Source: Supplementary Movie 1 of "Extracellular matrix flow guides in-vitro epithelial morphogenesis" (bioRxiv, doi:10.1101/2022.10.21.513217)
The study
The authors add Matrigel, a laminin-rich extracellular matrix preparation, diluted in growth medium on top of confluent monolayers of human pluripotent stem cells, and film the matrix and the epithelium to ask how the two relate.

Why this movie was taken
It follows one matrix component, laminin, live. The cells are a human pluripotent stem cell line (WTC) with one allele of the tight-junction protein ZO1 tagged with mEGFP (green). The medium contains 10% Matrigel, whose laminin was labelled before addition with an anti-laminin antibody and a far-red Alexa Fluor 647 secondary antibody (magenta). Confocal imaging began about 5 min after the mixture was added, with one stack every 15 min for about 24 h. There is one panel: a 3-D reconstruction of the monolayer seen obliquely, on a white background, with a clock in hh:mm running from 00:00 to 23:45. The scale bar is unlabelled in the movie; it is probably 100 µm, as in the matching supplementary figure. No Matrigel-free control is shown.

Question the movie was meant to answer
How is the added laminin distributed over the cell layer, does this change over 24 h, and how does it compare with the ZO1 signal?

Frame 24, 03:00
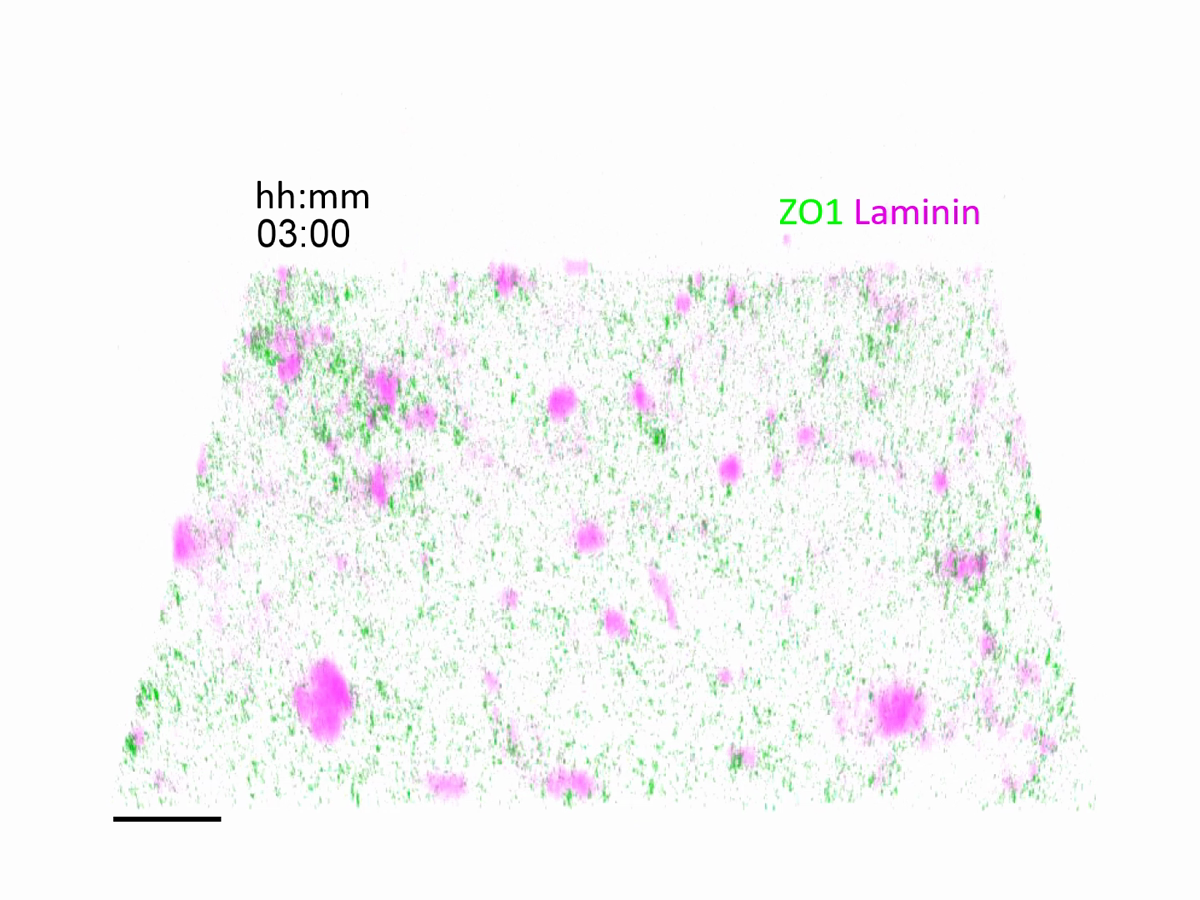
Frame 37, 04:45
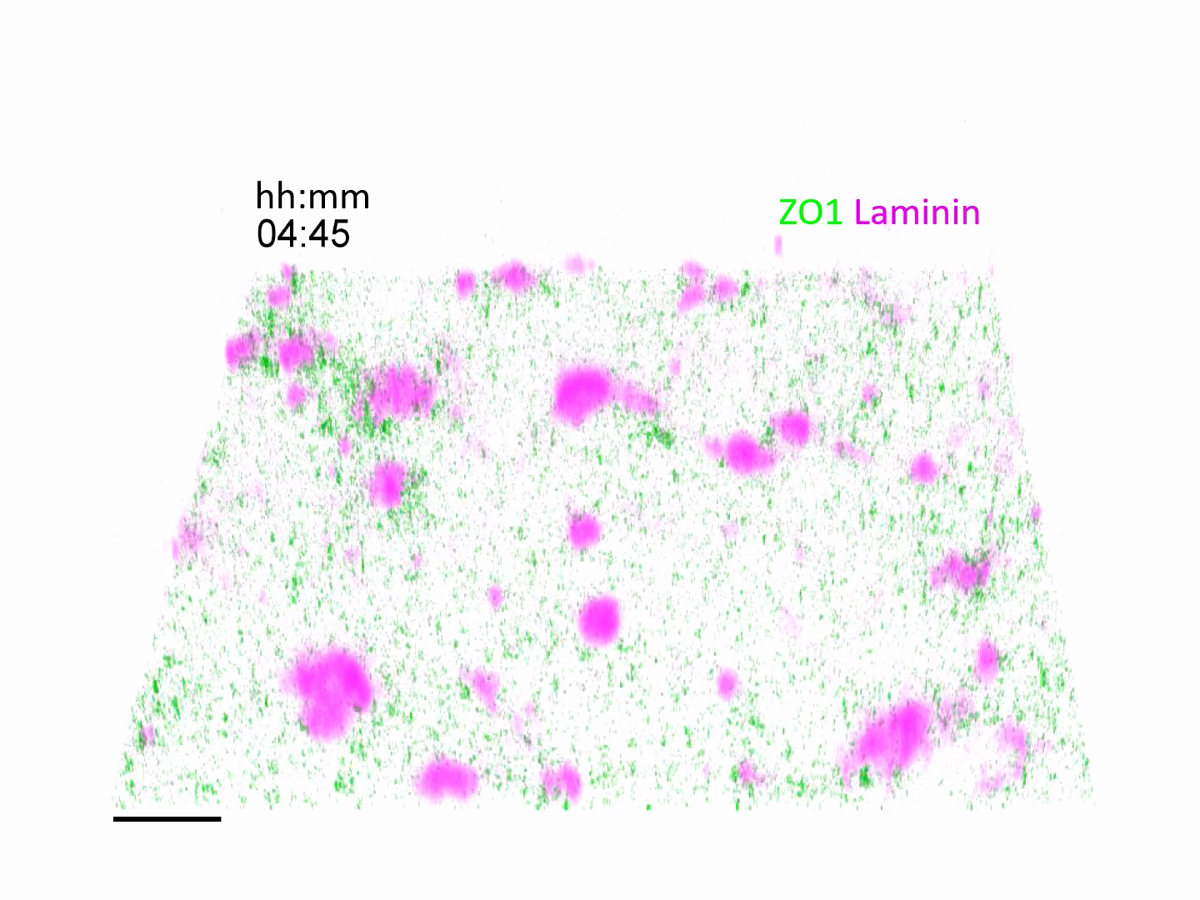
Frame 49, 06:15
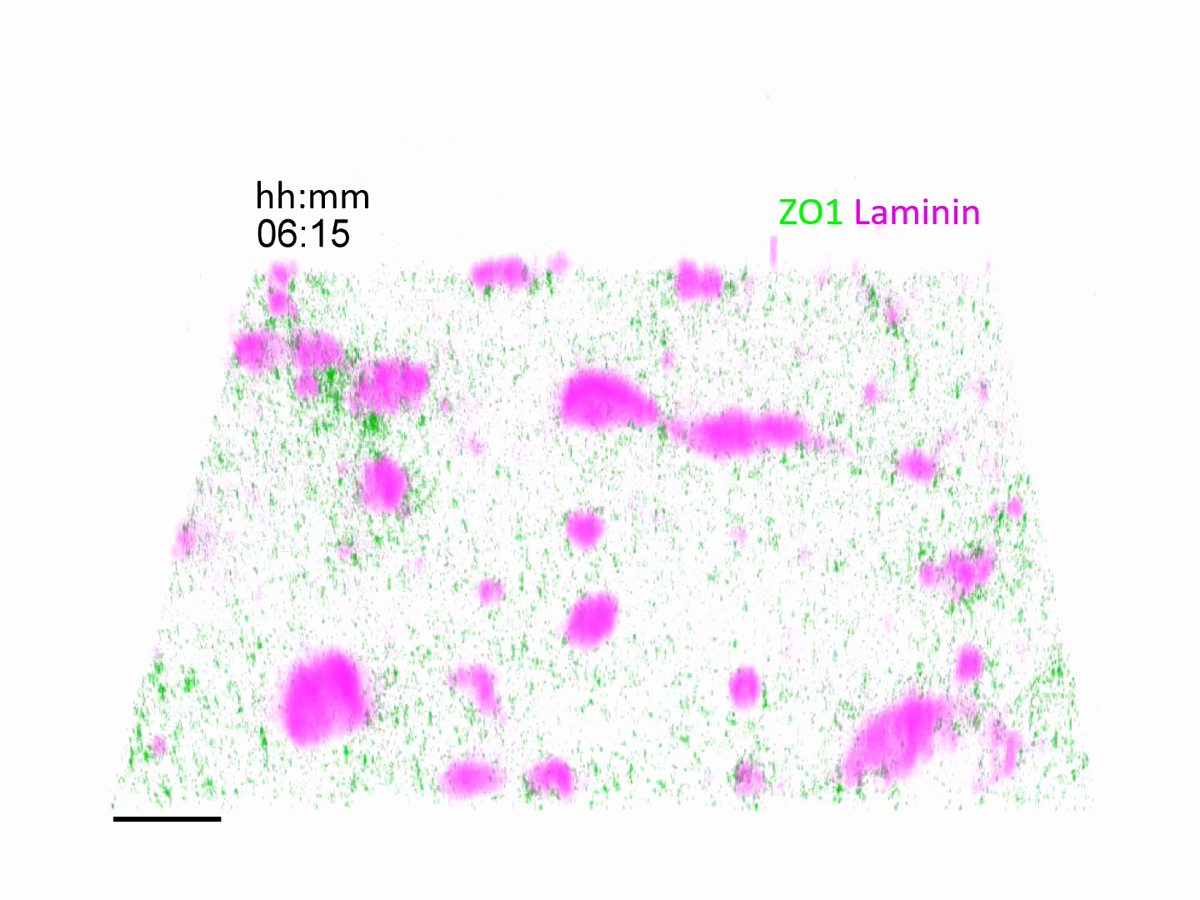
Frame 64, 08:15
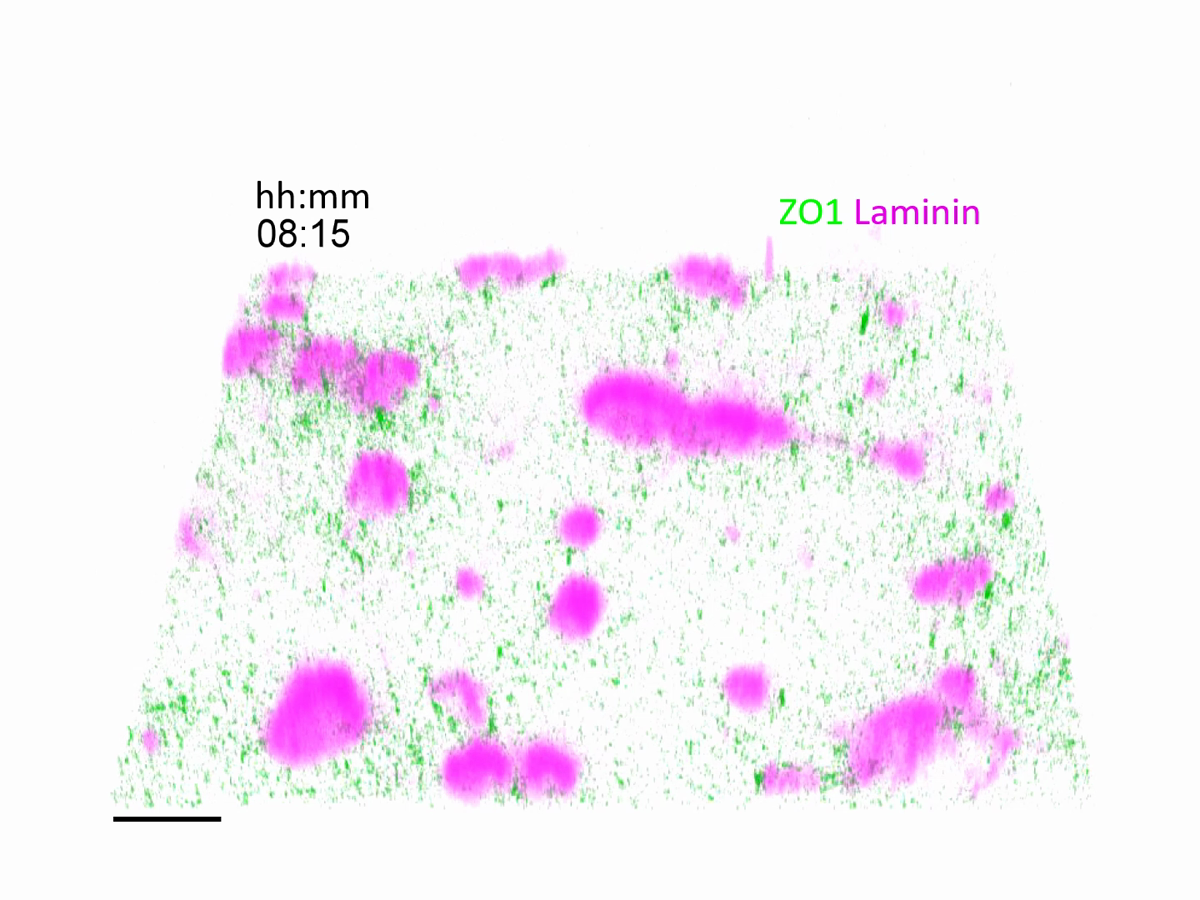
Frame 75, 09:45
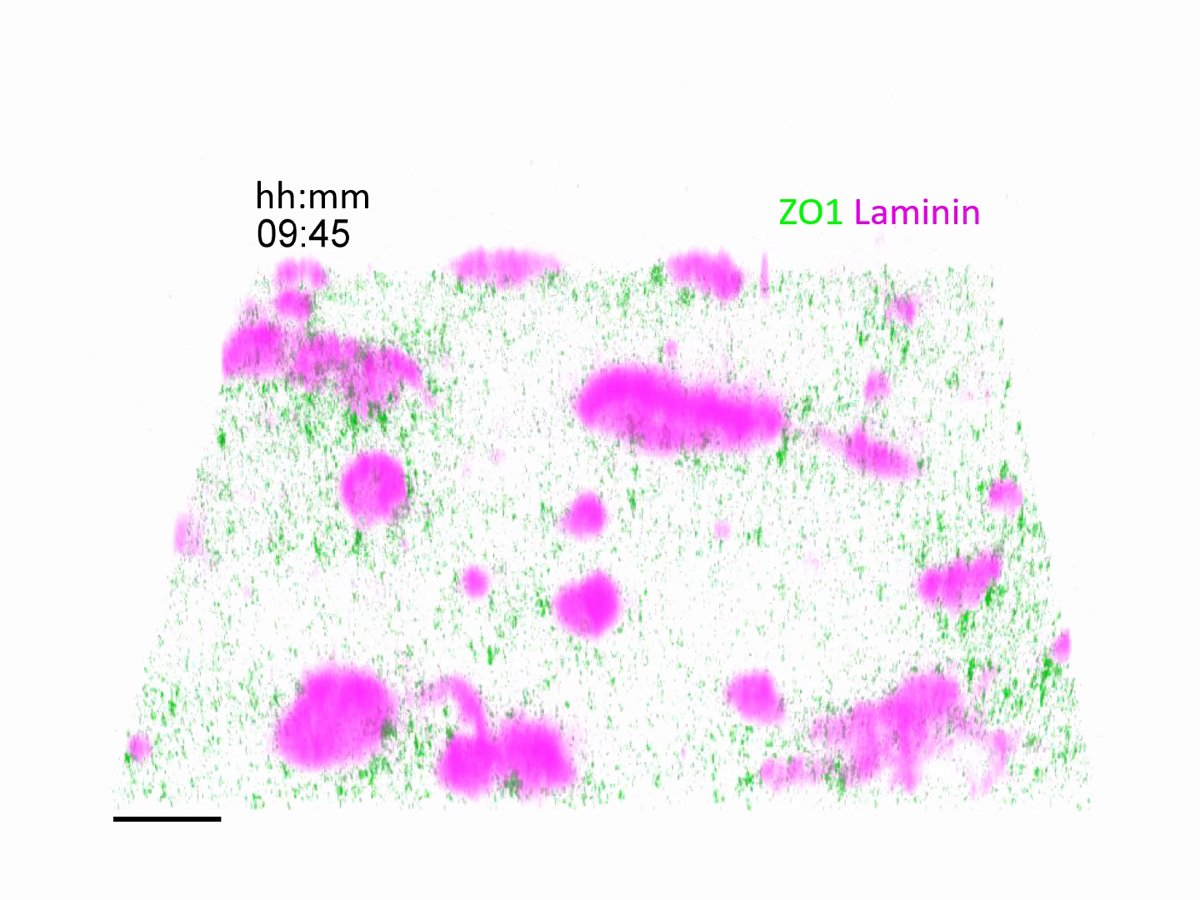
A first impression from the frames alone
A thin upright laminin filament or particle takes about 16 h to come down onto the central mass, then vanishes. Seen: a narrow upright laminin line shows just beyond the far edge from about 03:00. It stays near there until about 08:30, then shifts steadily toward the viewer or downward, with little sideways movement. By 18:00-19:30 it stands as a thin spike on the upper side of the central mass, and it is gone by about 20:15. The notes mention only the loss of this spike, not its path. A free particle in liquid medium should settle or drift away within minutes, so such slow one-way movement suggests an object held in a weak, unlabelled or subthreshold gel above the cells, or tethered to the central mass and reeled in. If so, the cells or the network can draw laminin from well above the layer as well as from its surface. The upright shape may be axial blur of a small particle.

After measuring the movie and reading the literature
Laminin speck sinks with the settling gel
One laminin speck high above the cells sinks slowly for about 18 hours until it meets a laminin clump, probably because it is caught in a weak gel that settles, and gel without any cells also settles in another movie of the same paper.

Matrigel diluted in medium and poured over an epithelium can form a weak, connected gel, and the object noted here behaves like a marker caught in it. The direct tests (raw stacks, blur calibration, a cell-free laminin movie) are not available, so the cause is inferred.

One object was followed. An upright laminin streak makes an unbroken track from about 2.25 h until it meets the central mass near 20 h. Two parts of the first description change. It does not wait until 08:30: its lower tip moves down from the start, while its upper end is cut flat, as an object entering the imaged stack from above would be. Nor does it vanish: a bright spot stays to the last frame, and Supplementary Fig 2 shows a mark there at 24 h. It also drifts sideways.

Other movies supply the indirect test. In movie 2, where colour gives height, 5 of 5 upright particles tracked fell, at 5-10 µm/h, though the colour filter cannot see below about 290 µm and two tracks flatten there. The tagged matrix as a whole first rises in visible height (91 to 111 µm) and then thins to 65 µm. In the cell-free field of movie 3, speed is near zero at the floor, rises with height from 0.6 to 7.9 px/h, and falls later; an injected shift was recovered. This pattern is that of a slab compacting. A cruder brightness measure did not show it, and the laminin object itself speeds up before it slows, which simple compaction does not predict.

So the first reader's weak gel is supported, but reeling in by cells is not needed. An added pull by cells is open and weakly supported: a coarse comparison shows faster upper bands with cells, a finer one does not at the top, and there is one field of each. The upright shape is probably axial blur under a 10x objective, untested.

The source paper already plots the process. Supplementary Fig 4 maps downward flow without cells, faster higher up, and its caption attributes it to settling during Matrigel polymerisation. The nearest outside paper opened describes collapse of a weak red-cell gel (PMC8832033). What is left is small: a single laminin aggregate can be seen coming down over about 18 h, and cell-free settling slows within 12 h. A useful caution follows: some matrix may reach the cells by settling, so vertical delivery deserves a control before accumulation is credited to cells alone.

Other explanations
(a) Cells or the central mass mainly reel in a tethered filament: about 10%. For: it ends on the mass, drifts sideways and speeds up at 8.5-12.5 h. Against: the tagged matrix descends without cells; no tether visible at display threshold. (b) Settling plus an added pull by cells: not exclusive, about 20%. For: at 1-h lag the two upper bands move 6.5-10 px/h with cells against 4-5.5 without. Against: in the finer measurement the top band is alike in the first half (8.0 and 10.2 with, 7.9 and 9.0 without) and not faster with cells in the second (4.0 and 0.2 against 4.9 and 6.3); only middle heights (178-248 px) are faster; correlations are poor. (c) Stage or focus drift: about 2%; sheet-level blobs stay put. (d) Streak or unrelated objects: about 2%; continuous track, and Supp Fig 2 shows the spike at four times. (e) Free particle in liquid: about 5%. An object several µm across should fall through in minutes to an hour (Stokes estimate, inference); a submicron one could be this slow but would diffuse widely. (f) A real upright fibre carried in the gel instead of blur: about 10%, untested and compatible with settling.

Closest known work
Nearest: the source preprint 10.1101/2022.10.21.513217 (opened by passages): already plots downward, height-dependent flow without cells and calls it settling. Left as new: only that single laminin aggregates can be followed riding down, and that cell-free settling slows within 12 h. PMC8832033 (opened, passages): red cells form a percolating gel that collapses as it sediments; same physical class, different material. PMC12149599 (search opening only, not opened): Matrigel overlay on stem-cell monolayers; opening does not mention settling. Six searches in all; none of the titles and openings returned treats vertical settling of dilute Matrigel overlays.

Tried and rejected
Legend hiding the object: rejected. Drift: no sign in sheet-level blobs or at the cell-free floor; floor bands with cells are too noisy to use (-1.5 to 5.6 px/h, errors 1.9-4.8). Disappearance at 20 h: rejected. R2 of 0.97 for the lower edge: not relied on, includes the tracking error. Intensity centre of mass in movie 3: did not show settling without cells (387.5 to 381.5 rows, slightly upward), so it disagrees with the displacement result; it mixes brightness changes with motion. Tracking after 17.5 h merges with the mass; discarded. Absolute speed in the main movie: not claimed, stack height unknown. Movie 3 not converted to µm: bar unlabelled. My earlier wording that particles in movie 2 do not all land on domes is withdrawn: not counted.

